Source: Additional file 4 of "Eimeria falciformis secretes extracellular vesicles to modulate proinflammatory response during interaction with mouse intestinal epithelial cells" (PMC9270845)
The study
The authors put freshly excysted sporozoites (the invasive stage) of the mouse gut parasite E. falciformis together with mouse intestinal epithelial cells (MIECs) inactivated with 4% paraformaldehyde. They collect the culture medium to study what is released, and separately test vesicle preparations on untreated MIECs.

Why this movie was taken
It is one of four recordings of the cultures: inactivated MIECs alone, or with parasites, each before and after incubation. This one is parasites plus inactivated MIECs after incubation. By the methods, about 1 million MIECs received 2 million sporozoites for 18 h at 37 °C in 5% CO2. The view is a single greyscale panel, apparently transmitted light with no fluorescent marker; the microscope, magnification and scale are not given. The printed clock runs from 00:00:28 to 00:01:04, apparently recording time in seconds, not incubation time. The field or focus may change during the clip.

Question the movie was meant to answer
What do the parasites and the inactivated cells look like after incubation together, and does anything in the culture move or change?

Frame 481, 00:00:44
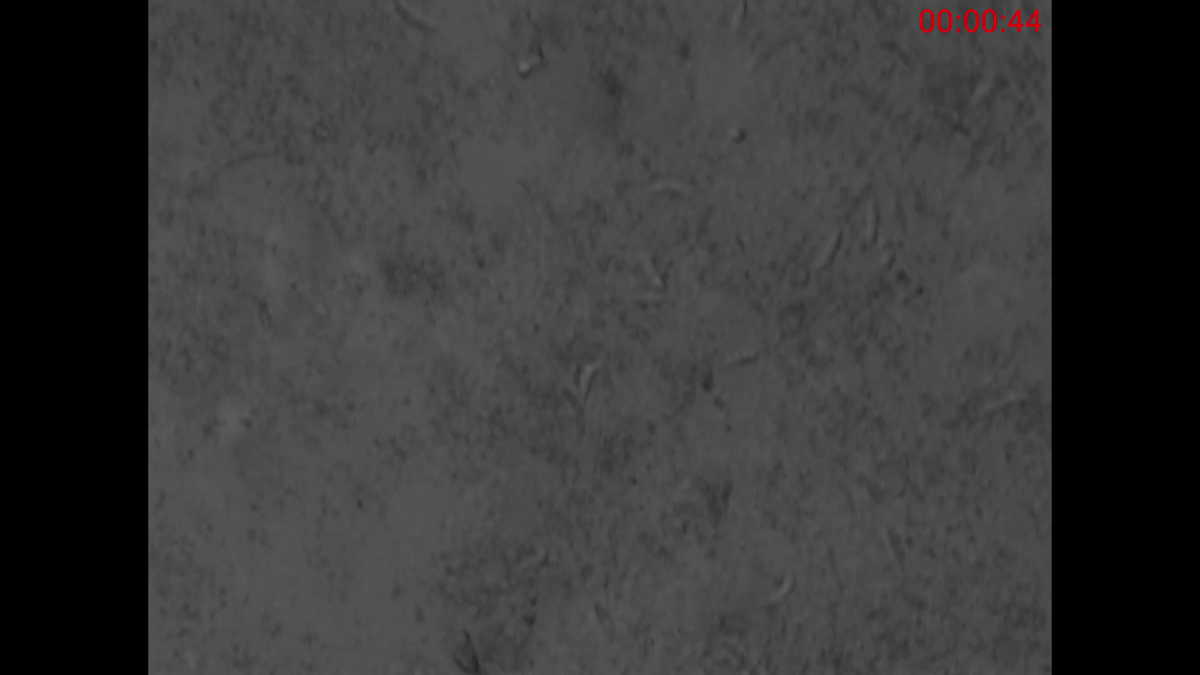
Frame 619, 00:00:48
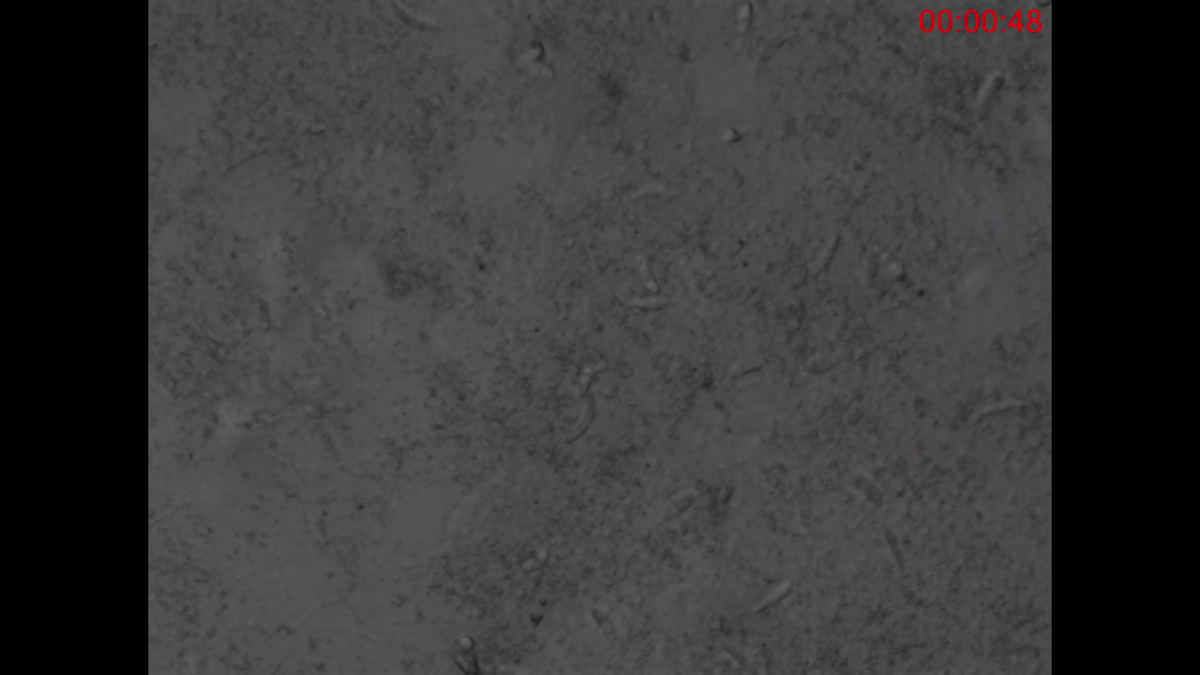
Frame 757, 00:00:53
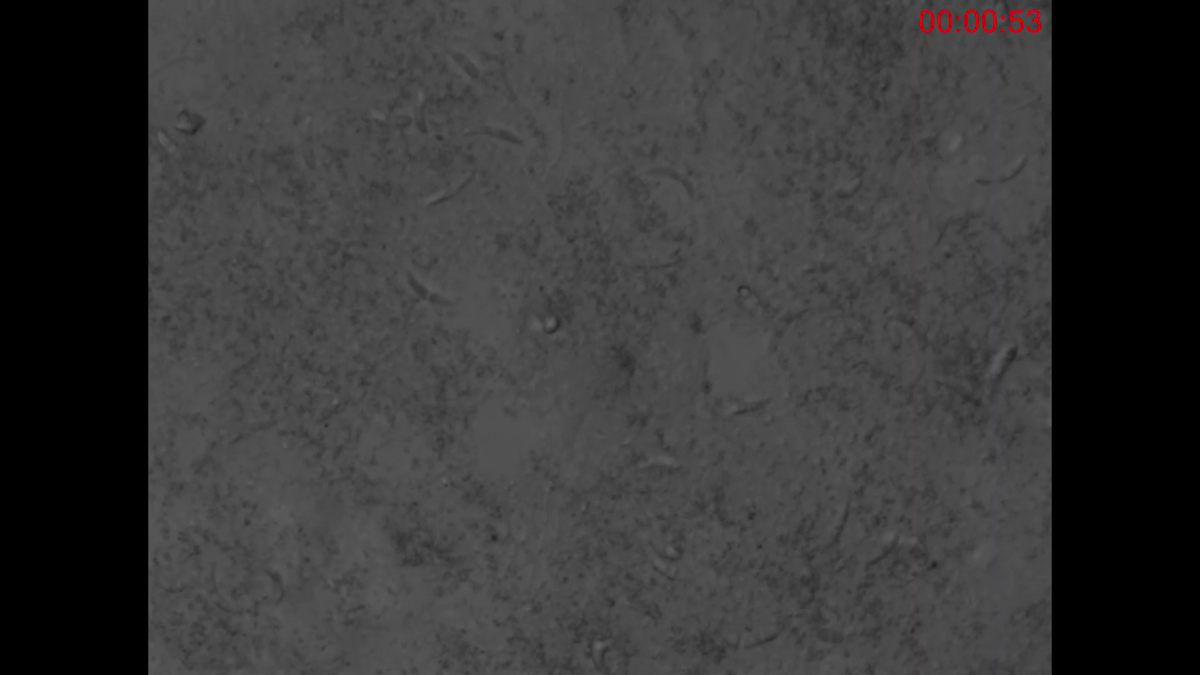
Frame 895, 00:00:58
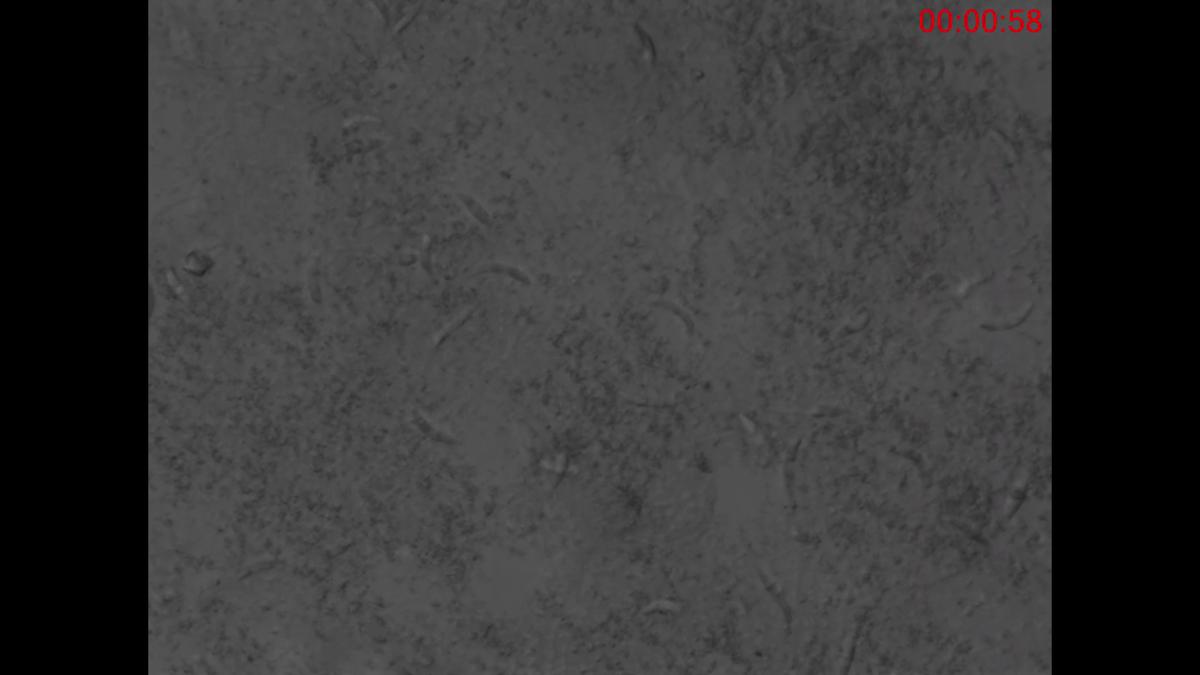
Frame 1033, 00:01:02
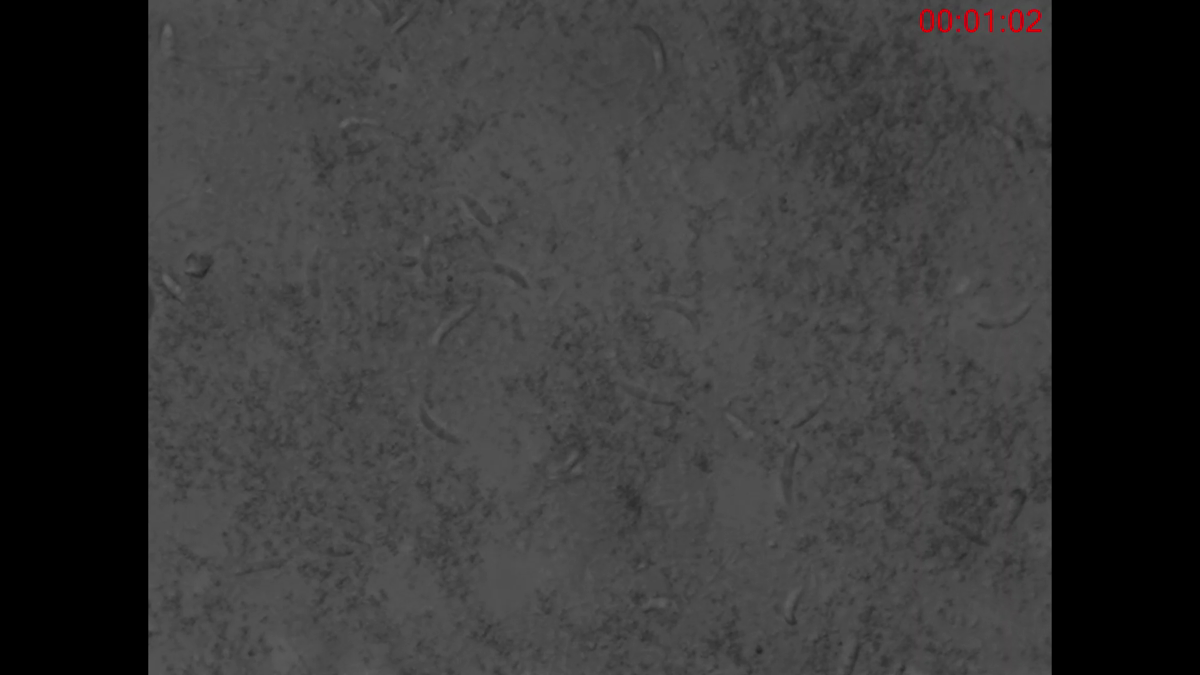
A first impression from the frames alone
One body goes from tailed to spherical to two-lobed to rod-shaped within about 17 s. Seen: the bright-ended body shortens into a small thick-rimmed sphere by about frames 716-757, stays compact through 841, is broader and two-lobed at 872-934, and is a slanted rod by 965-1033. Rounding up is usually read as degeneration in excysted sporozoites, but this change reverses. Inference: the cell either stands on one end and lies down again, as Toxoplasma does when twirling upright, or truly contracts and re-extends. An upright phase would fit attachment by one pole, a posture the layer's other cells rarely show. Caveat: part of the sequence runs through stage travel, so identity depends on tracking by neighbours.

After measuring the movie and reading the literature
One parasite seems to stand, then lie down
In an 18-hour culture of a mouse gut parasite with fixed gut cells, one body (of ten followed) looks like a tailed rod, then a small sphere, then a rod again within about 16 seconds, most likely because a living, curved parasite tips up on one end and lies back down rather than truly changing shape.

A round outline is easily read as a dying sporozoite. Here one body looks round for a few seconds and then becomes an ordinary rod. Whether it stood on end cannot be tested directly, because the movie has no depth information; that part is inference.

The sequence itself is real, and was seen in 1 of 10 bodies followed. Registration gives a still stage at 491-665 and 787-1089, with about 408 px of travel between. Compensated crops keep the body beside the same granule clump, and the sphere-to-rod half happens with the stage still.

At 44 s a bright-ended rod leans to the lower left from a dark rim. Over 3.3 s its axis turns from -57 to +36 degrees while the rim stays within about 4 px; the rim later creeps about 7 px. The swinging part blurs and the rim closes into a ring (573-717). The body is compact, about 14 px across, until 799, two-lobed at 813-819 and a rod 41 px long at 997. The first reader placed the two-lobed stage too late; otherwise the sequence stands.

Focus does not produce it: field contrast is flat, and while the target loses all resemblance to itself (0.08, then -0.21) a granule patch close by holds 0.89. Of the nine other bodies, one lengthens from 30 to 63 px, one glides in and foreshortens, one compact body never changes, and six show no such change. Parasite-free controls are static; the pre-incubation movie cannot resolve single cells.

The simplest account is a curved sporozoite held near one point that rises, is seen end-on, and lies down. The blurred wing argues that length left the focal plane rather than vanished. A folding body or an overlapping neighbour could also explain the second lobe and remain live rivals; true contraction is unlikely but not excluded. No complete rotation was seen, so twirling is not shown.

The paper does not report it. Its graphical abstract draws sporozoites upright on the fixed cells, but that is a cartoon. In Toxoplasma, upright twirling and the lift-and-flip of helical gliding are established, and E. christenseni sporozoites glide and contract. What is left is one likely Eimeria case of a known behaviour, and a caution: at least this body's rounding, seen in a single image, would have been misread.

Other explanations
1) A bent body folding and reopening, with or without tilt: about 0.14. For: one dark rim encloses both lobes at 813-827 and the V opens into a rod at 901-961. Against: the lone circle at 717-799 is small for an in-plane fold of a rod 41 px long.
2) Two overlapping sporozoites, one upright and one lying: about 0.1. For: the wing at 601-681 passes beside the ring like a separate out-of-focus rod; a right-hand lobe stays to about 1000. Against: no body is seen arriving or leaving the site at 787-1089, and one rod remains. One body must still change posture.
3) True contraction and re-extension: about 0.05. Against: the wing stays visible while the ring forms. Not excluded without z data; contractility is reported in E. christenseni.
4) Focus or stage artefact, or different bodies: about 0.01. Against: checks.
Passive rocking by the granular layer: unlikely, as the nearby granule patch keeps correlation 0.84-0.94, but not tested directly.

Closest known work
Nearest: PMC3906025 (passages opened). Toxoplasma tachyzoites on 2D surfaces twirl upright on the posterior end, or glide helically, lifting the apical end and flipping back. Same: an upright phase and a return to lying. Differs: species, stage; no named pole or full rotation here.
PMC11631758 (passages opened): one Toxoplasma cell switches between pendulum, helical and twirling modes over minutes.
PMC12727631 (passages opened): fresh Eimeria christenseni sporozoites show 'typical gliding and contractility movements'; no upright posture in the passages read.
PMC10081493 (passages opened): E. tenella sporozoites round slowly inside host cells; cytochalasin D blocks Eimeria gliding.
PMC3323635 (passages opened): Babesia merozoites, helical gliding only.
PMC10460027 (passages opened): helical gliding of Toxoplasma, not Eimeria.
Left as new: one likely case in an E. falciformis sporozoite after 18 h on fixed cells. The original Toxoplasma study (Hakansson et al.) and older Eimeria motility work were not opened.

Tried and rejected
Focus drift, stage motion and mistaken identity were tested and rejected. Two segmentations contaminated by neighbours were set aside (target extent) for the bright component, which itself merges body and wing at 549-600. The dark-minimum finder jumped to the granule clump after 610, so the rim centroid was remeasured in a narrow box. A check failed on frame parity and was rerun as a check. Length of the other bodies is noisy by the same method (for example crescent (432,432) reads 25-52 px when by eye it is unchanged), so only the steady rise of the (45,655) body is used. Scale in micrometres and rotation handedness cannot be given. MOESM2 cannot resolve single sporozoites.

